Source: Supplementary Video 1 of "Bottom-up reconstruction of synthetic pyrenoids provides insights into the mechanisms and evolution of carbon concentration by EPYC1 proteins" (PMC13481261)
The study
The authors work with purified proteins, without cells. They fuse a simple bacterial form II Rubisco (CbbM, from Rhodospirillum rubrum) to disordered proteins such as EPYC1, a pyrenoid protein of the green alga Chlamydomonas reinhardtii, and study condensates (protein droplets) and CO2 fixation in vitro.

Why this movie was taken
It is an activity test of condensates made of CbbM–EPYC1 lacking the Rubisco small-subunit recognition motifs (CbbM–EPYC1CRΔα). Coupling enzymes convert the Rubisco product 3-PG further, yielding hydrogen peroxide, which horseradish peroxidase uses to make fluorescent resorufin. Red is the resorufin channel (excited at 570 nm, detected at 585–600 nm); the protein itself is not described as labelled. The reaction is started by adding the Rubisco substrate RuBP; its exact timing relative to the clock is not stated. Single panel, confocal microscopy in a glass-bottom well, about 25 min, clock in min:s. Original images were 1,024 × 1,024 pixels at 80.17 nm per pixel; the file is 512 × 512, with no scale bar.

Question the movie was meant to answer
Is the Rubisco in the condensates enzymatically active, and how does the fluorescence signal behave over time inside and outside them?

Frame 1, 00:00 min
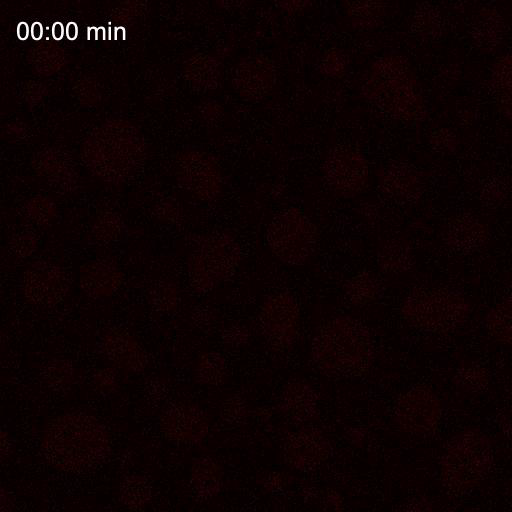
The system is a cell-free, minimal version of a pyrenoid, the Rubisco-rich condensate in which algae fix CO2. In the alga, EPYC1 gathers Rubisco through helices that bind its small subunits. CbbM has no small subunits, so here the disordered EPYC1 chain is fused directly to the enzyme, and its recognition helices are removed. Condensation therefore probably rests on weak contacts between chains, multiplied by the joining of CbbM subunits into dimers.

Given RuBP and CO2, active Rubisco makes 3-PG, which the coupling enzymes turn into hydrogen peroxide, and peroxidase then uses that to form resorufin. The signal thus reports Rubisco activity several steps downstream. Resorufin is small and mobile, so its location reflects partitioning and diffusion as well as where it was made.

At present the protein has already condensed into many separate, mostly rounded droplets, the largest about 10 µm across by the stated pixel size. Resorufin signal is barely detectable, though slightly higher inside the droplets than in the dilute phase. This could be a little early product, dye oxidized beforehand and concentrated by the protein, or weak protein autofluorescence. One frame cannot separate these or show catalysis; a sustained rise would be the first sign of turnover.

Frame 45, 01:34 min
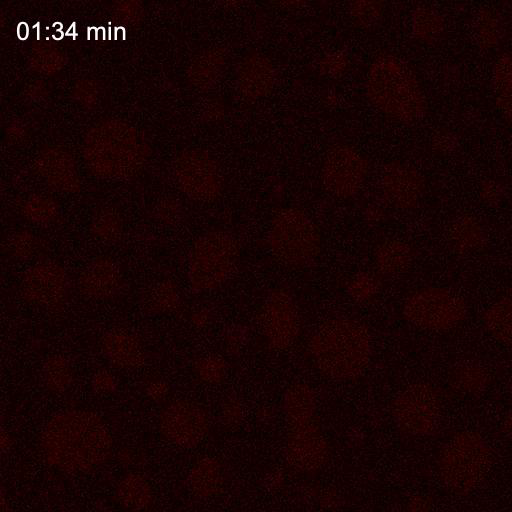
Resorufin is accumulating, so the coupled reaction is probably running: CbbM makes 3-PG, and the coupling enzymes and peroxidase turn it into dye. The dilute phase brightens from the first frames and roughly doubles by 01:34, and the droplets follow within about ten seconds. No long lag is seen, so RuBP was probably added, and the cascade primed, before the clock started.

The rise weakens protein autofluorescence and pre-oxidized dye as full explanations, since neither should grow like this. They may still supply the droplets' head start: their excess falls from nearly twofold to about 1.6-fold as new dye appears. Dye oxidation without Rubisco still needs a no-RuBP control, because light alone can convert such a precursor once some resorufin is present [PMC7954804].

Large and small droplets brighten together, with no clear rim. Small molecules should cross a few micrometres within seconds even if slowed, so the droplet excess probably reflects resorufin partitioning more than the site of synthesis.

CbbM–EPYC1CRΔα also behaves as a liquid. A droplet about 6 µm wide takes up a tiny neighbour from about 00:50 and becomes pointed on that side, and near the bottom two larger droplets are just making contact.

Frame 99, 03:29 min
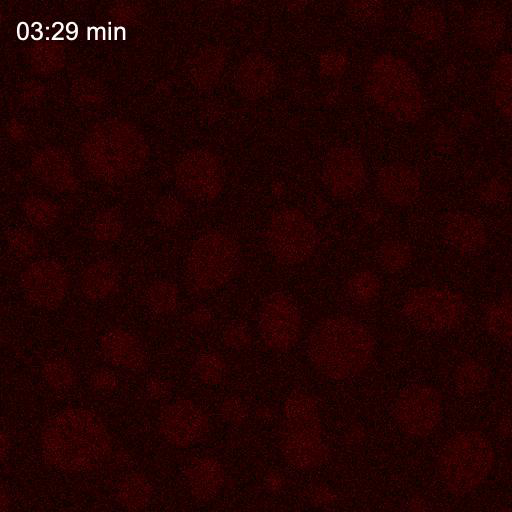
The cascade keeps making resorufin, though already more slowly: both phases gain dye at about three quarters of their average rate over the first minute and a half. There is no plateau, so RuBP, the coupling reagents and the dye precursor are probably not exhausted. If RuBP drives the rise, sustained output means the CbbM–EPYC1CRΔα preparation still turns over. Enzyme dissolved in the dilute phase could contribute, however, and the signal cannot apportion activity between the phases.

The dilute phase brightens along with the droplets, which stay about 1.6 times as bright. This parallel rise fits rapid exchange of resorufin across the droplet boundary, with the protein phase holding a constant share, rather than product trapped where it forms.

The main structural event is fusion. The touching pair near the bottom joins from about 01:30, and its waist fills by about 03:00, leaving one tapered body about 13.5 by 7 µm. Two much smaller droplets also merge shortly after 02:00. The protein phase is therefore a liquid, but a slow one, because capillary closure of a neck this size takes over a minute. Older oval droplets hardly round, which suggests adhesion to the glass as well as viscosity.

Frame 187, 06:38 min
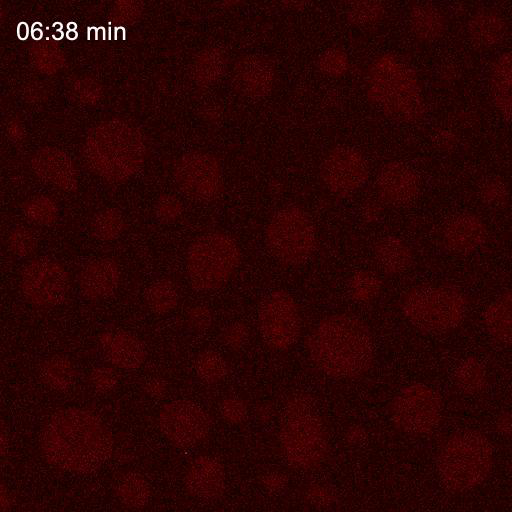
The coupled reaction is still producing resorufin after six minutes, but at about half the pace of the previous two minutes. Both phases gain about a quarter over this interval without levelling off, so if RuBP drives the rise, CbbM is still turning over and no reagent has run out. A rate that falls from the start is unlike the accelerating, self-amplifying photooxidation reported for this dye precursor [PMC7954804], although that comparison cannot replace a no-RuBP control.

The droplets keep their roughly 1.6-fold excess, as expected if the protein phase takes up a constant share of a growing dye pool. Inside, some droplets are even, while others carry lasting brighter patches a few per cent above their mean. Denser protein or bound dye could cause these, or uneven contact with the glass; they do not show where the enzyme works.

The tapered body from the earlier fusion keeps relaxing slowly, shortening from about 13.3 to 12.3 µm and widening slightly. CbbM–EPYC1CRΔα thus flows over minutes, as a viscous phase or one held by adhesion. Just before 06:38 the largest droplet, toward the lower left, touches a tiny neighbour and begins to absorb it.

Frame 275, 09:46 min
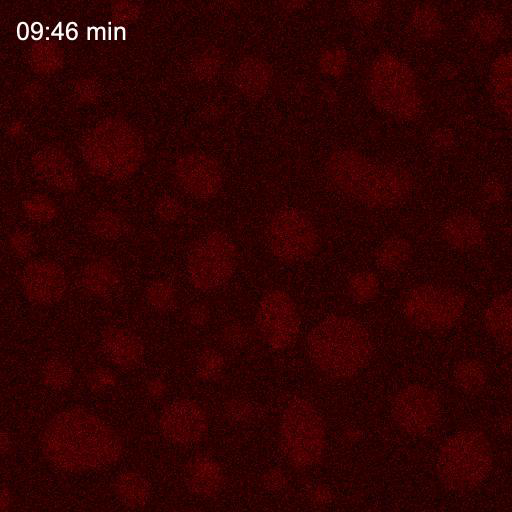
The condensates are coarsening as liquids while resorufin output slows but continues: both phases gain about 13% over three minutes, at roughly 60% of the preceding rate. RuBP or dye precursor could be running low, Rubisco or a coupling enzyme losing activity, or bleaching and further oxidation offsetting production. This signal alone cannot tell these apart. The droplets keep their excess of about 1.6-fold, even during fusion, as expected for partitioned dye.

Several droplets merge. The largest one absorbs the tiny neighbour it touched near 06:38 and bulges on that side. A droplet about 7 µm wide takes up a small one from about 06:50 and becomes tapered. It then stays apart from a second large neighbour until just after eight minutes, when those two touch. Their neck widens within roughly a minute, leaving a bent body about 14 µm long. Two small droplets elsewhere join near 08:40. CbbM–EPYC1CRΔα chains thus exchange partners enough for surface tension to close necks, and slow rounding again fits viscosity or glass adhesion.

The smallest droplets stop gaining contrast while large ones keep brightening. They may be losing protein, or leaving the focal plane.

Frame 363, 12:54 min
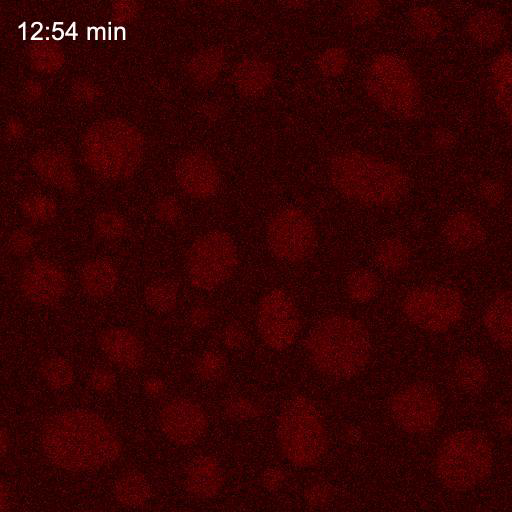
Resorufin keeps accumulating: droplets and dilute phase each gain roughly another 10%, at about the same pace as in the preceding three minutes. The slowdown seen earlier has therefore eased for now, and the cascade is neither exhausted nor fully inactivated. The droplets keep their 1.6-fold excess, so partitioning is essentially unchanged while the dye pool grows.

No new fusion is evident. The recently fused droplet keeps relaxing, however: its bend largely fills in, and it shortens to roughly 13 µm, becoming a plumper oval. Surface tension is thus still moving CbbM–EPYC1CRΔα over minutes, as expected for a viscous liquid. Several older oval droplets barely change shape over the same interval. Viscosity alone should let these smaller bodies round up at least as quickly, so adhesion to the glass probably holds some of their outlines, although local ageing of the protein phase is also possible.

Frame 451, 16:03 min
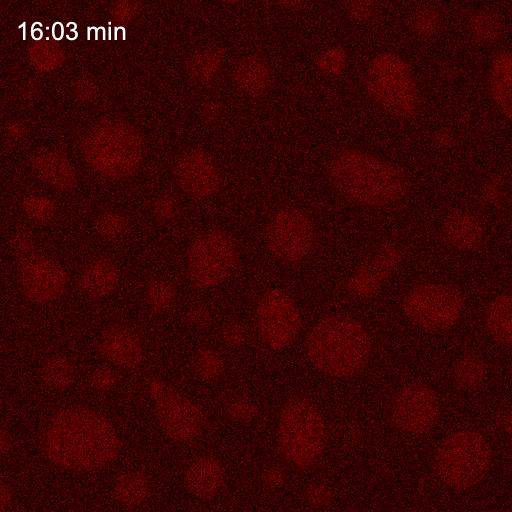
Coarsening resumes while resorufin goes on rising, by about 7% in both phases over three minutes, more slowly than before. The cascade therefore still yields more dye than is lost. The droplets keep their 1.6-fold excess, as expected if dye partitions into the protein phase.

Three pairs join. Two droplets near the centre, each about 5 µm wide, stay separate until about 14:00, then link. Their neck fills in one to one and a half minutes, leaving a rod about 10 µm long that has not rounded. Around 15:00 a small droplet joins a larger neighbour lower in the field, and the pair is now a teardrop whose tip marks the absorbed partner. Near the left edge a third pair links at about 15:30 and still has a waist at 16:03. CbbM–EPYC1CRΔα chains thus still rearrange after 16 minutes, which weakens widespread ageing as the reason older ovals persist and favours viscosity plus glass adhesion.

The partners hardly travel before joining, so slight spreading or drift, or contact outside the focal plane, probably closes the gap. Fusion happens both while dye accumulates quickly and now while it accumulates slowly, so the movie gives no sign that coarsening follows the reaction rate.

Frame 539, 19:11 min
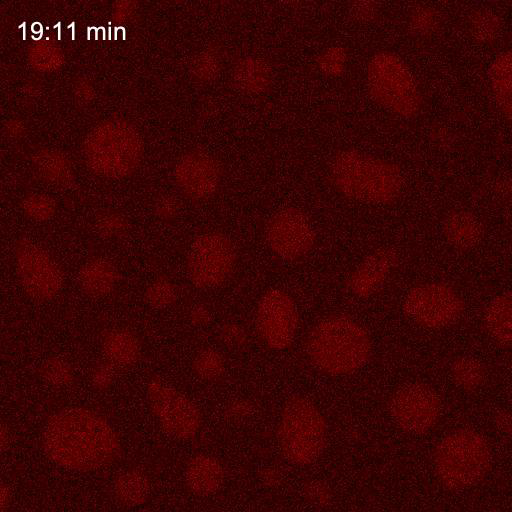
Resorufin still rises slowly, by about 4–5% in both phases over three minutes, so production continues to outpace loss. The droplets hold their 1.6-fold excess, which again points to partitioning.

The linked pair at the left edge closes its waist by about 17:00 and becomes a tapered body roughly 10 by 6 µm. CbbM–EPYC1CRΔα can therefore still flow, arguing against general hardening. Its pointed end, on the side of the absorbed partner, persists to 19:11. Near the end of the interval, at about 19:00, a small droplet in the lower left touches a larger neighbour and starts to join it.

Older fused bodies relax only slowly. The rod near the centre shortens from about 10.4 to 9.2 µm without rounding, and the teardrop keeps its tip. Quick neck filling followed by slow rounding, with tips left where small partners sat, favours adhesion to the glass over viscosity alone.

The smallest droplets keep losing contrast while large ones brighten. Ostwald ripening, in which protein moves through the dilute phase to larger droplets, would predict growth of the large ones, but these narrow slightly and their edges soften. A shift of the focal plane relative to the droplets is therefore the likelier cause.

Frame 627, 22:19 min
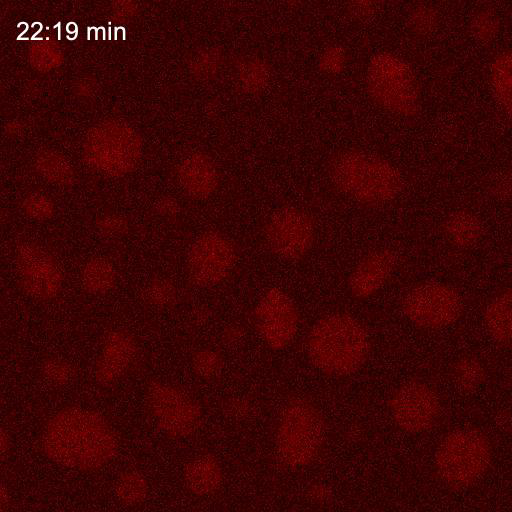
The condensates are still fusing while resorufin creeps upward, by about 3% in both phases over three minutes. Production has nearly stopped or is almost matched by dye loss. The droplets' excess is unchanged.

The clearest new event is near the bottom, where the egg-shaped droplet formed by the first large fusion meets a small, faint neighbour. The two are separate until about 20:45, bridged by about 21:00, and the larger body then carries a pointed tip on that side, shrinking by 22:19. In the lower left, the pair that touched at about 19:00 draws together to roughly 9 by 5.5 µm. Its waist becomes shallower but still separates two lobes. CbbM–EPYC1CRΔα thus still flows after 21 minutes, though slowly, which again argues against general hardening.

The teardrop keeps its tip and the rod near the centre stays elongated, at about 9 µm, as expected if adhesion to the glass holds their outlines.

The smallest droplets fade further, even in absolute terms, while large ones keep brightening. The larger droplets do not grow and their outlines stay softened, so a focal shift, or flattening of droplets on the glass, explains this better than Ostwald ripening.

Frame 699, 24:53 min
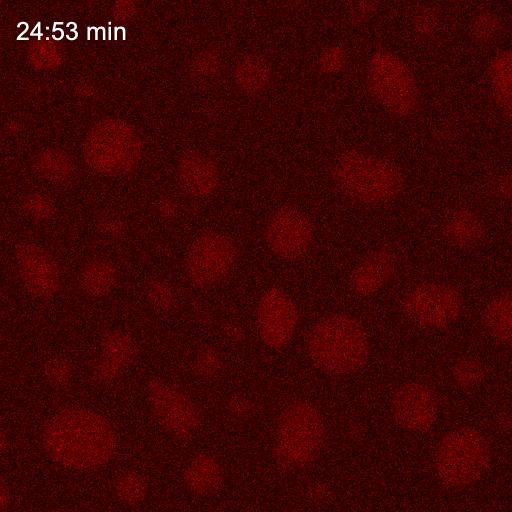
The system is close to settling: resorufin still rises, but only by about 2–3% in these two and a half minutes, and no new fusion is evident. In the dilute phase the net rate is now under a tenth of its initial value. Production is therefore almost spent or nearly balanced by loss. The droplets remain about 1.6 times as bright as the dilute phase, so partitioning persists as output fades.

The teardrop near the lower left still has a clear tip, and most other elongated droplets keep their shapes, which fits adhesion to the glass holding CbbM–EPYC1CRΔα outlines that surface tension would otherwise round. Flow has not stopped, however: the small tip left on the egg-shaped droplet by its last fusion draws in further, and the rod near the centre shortens slightly. The smallest droplets are dim but fade little more in this interval, giving no added support for Ostwald ripening.

Across the movie, the rise, fastest at the start, fits active CbbM in a preparation that stays condensed. Without a no-RuBP control and a measure of dissolved enzyme, it cannot show how much catalysis occurs inside the droplets.

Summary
The system is a cell-free pyrenoid mimic: CbbM fused to an EPYC1 chain lacking its recognition motifs, condensed into droplets mostly up to roughly 10 µm wide. If CbbM turns RuBP and CO2 into 3-PG, coupling enzymes and peroxidase convert that output into resorufin, a mobile dye that reports activity several steps downstream.

At 00:00 resorufin was barely detectable. It rose from the first frames in droplets and dilute phase together, fastest in the first minutes and then ever more slowly, with a nearly constant pace between about 06:38 and 12:54. It never reached a true plateau: the last two and a half minutes still added 2–3%. The droplets' excess began near twofold and settled within three minutes at about 1.6-fold, probably because resorufin partitions into the protein phase.

Meanwhile the condensates behaved as slow liquids. Neighbours fused from about 00:50 and 01:30, shortly after 02:00, near 06:40, 06:50, 08:15, 08:40, 14:10, 15:00 and 15:30, and at about 19:00 and 21:00. Necks of larger pairs usually filled within one to two minutes, but several fused bodies remained elongated, tapered or lobed, probably through viscosity and glass adhesion.

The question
The movie answers partly. The signal's behaviour is clear: by 24:53 resorufin has risen nearly fivefold in the droplets and more than fivefold outside, about half of it in the first four to five minutes. Droplets stay brighter than their surroundings by a nearly constant factor.

The rise fits active CbbM in a preparation that remains condensed, and Chlamydomonas Rubisco condensed with EPYC1 makes 3-PG as fast as the soluble enzyme [PMC6265248]. It does not prove that Rubisco inside these droplets does the work. Dissolved enzyme could contribute, resorufin probably crosses the boundary quickly, and no control without RuBP is shown. The droplet excess therefore probably reports partitioning and cannot measure local catalysis. The slowdown likewise does not show that CbbM became inactive.

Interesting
1. Droplets fuse but often fail to round. The rod near the centre, formed just after 14:00, shortens from about 10 to 8 µm but is still elongated at 24:53, and tips persist where small partners were absorbed. Glass adhesion probably holds them; local ageing is possible. I am confident of the shapes, less of the cause. Compare passivated glass, side views, and photobleaching recovery of labelled protein in young and old droplets.

2. The smallest droplets lose contrast from about 07:00, falling from roughly three quarters to two fifths of that of large droplets, and several nearly vanish. Large ones also narrow (one from about 10 to 9.3 µm) and their edges soften. Large droplets that do not grow argue against simple Ostwald ripening; a focal shift, flattening on the glass or partial dissolution could explain both changes. The trend is fairly certain, its cause is not. Z-stacks of labelled protein, with and without RuBP, would separate these.

3. Resorufin output slows continuously while fusion goes on. RuBP or dye-precursor depletion, enzyme inactivation, or dye bleaching and overoxidation could each cause this. The slowdown is certain, its cause unknown. Add RuBP, 3-PG, hydrogen peroxide or fresh dye precursor separately after 15 minutes, and vary the light dose.

4. Some droplets carry lasting brighter patches while others are even. Denser protein, bound dye or uneven contact with the glass could cause this. The patches are reproducible over many frames, but their meaning is a guess; labelled protein imaged together with resorufin would test it.

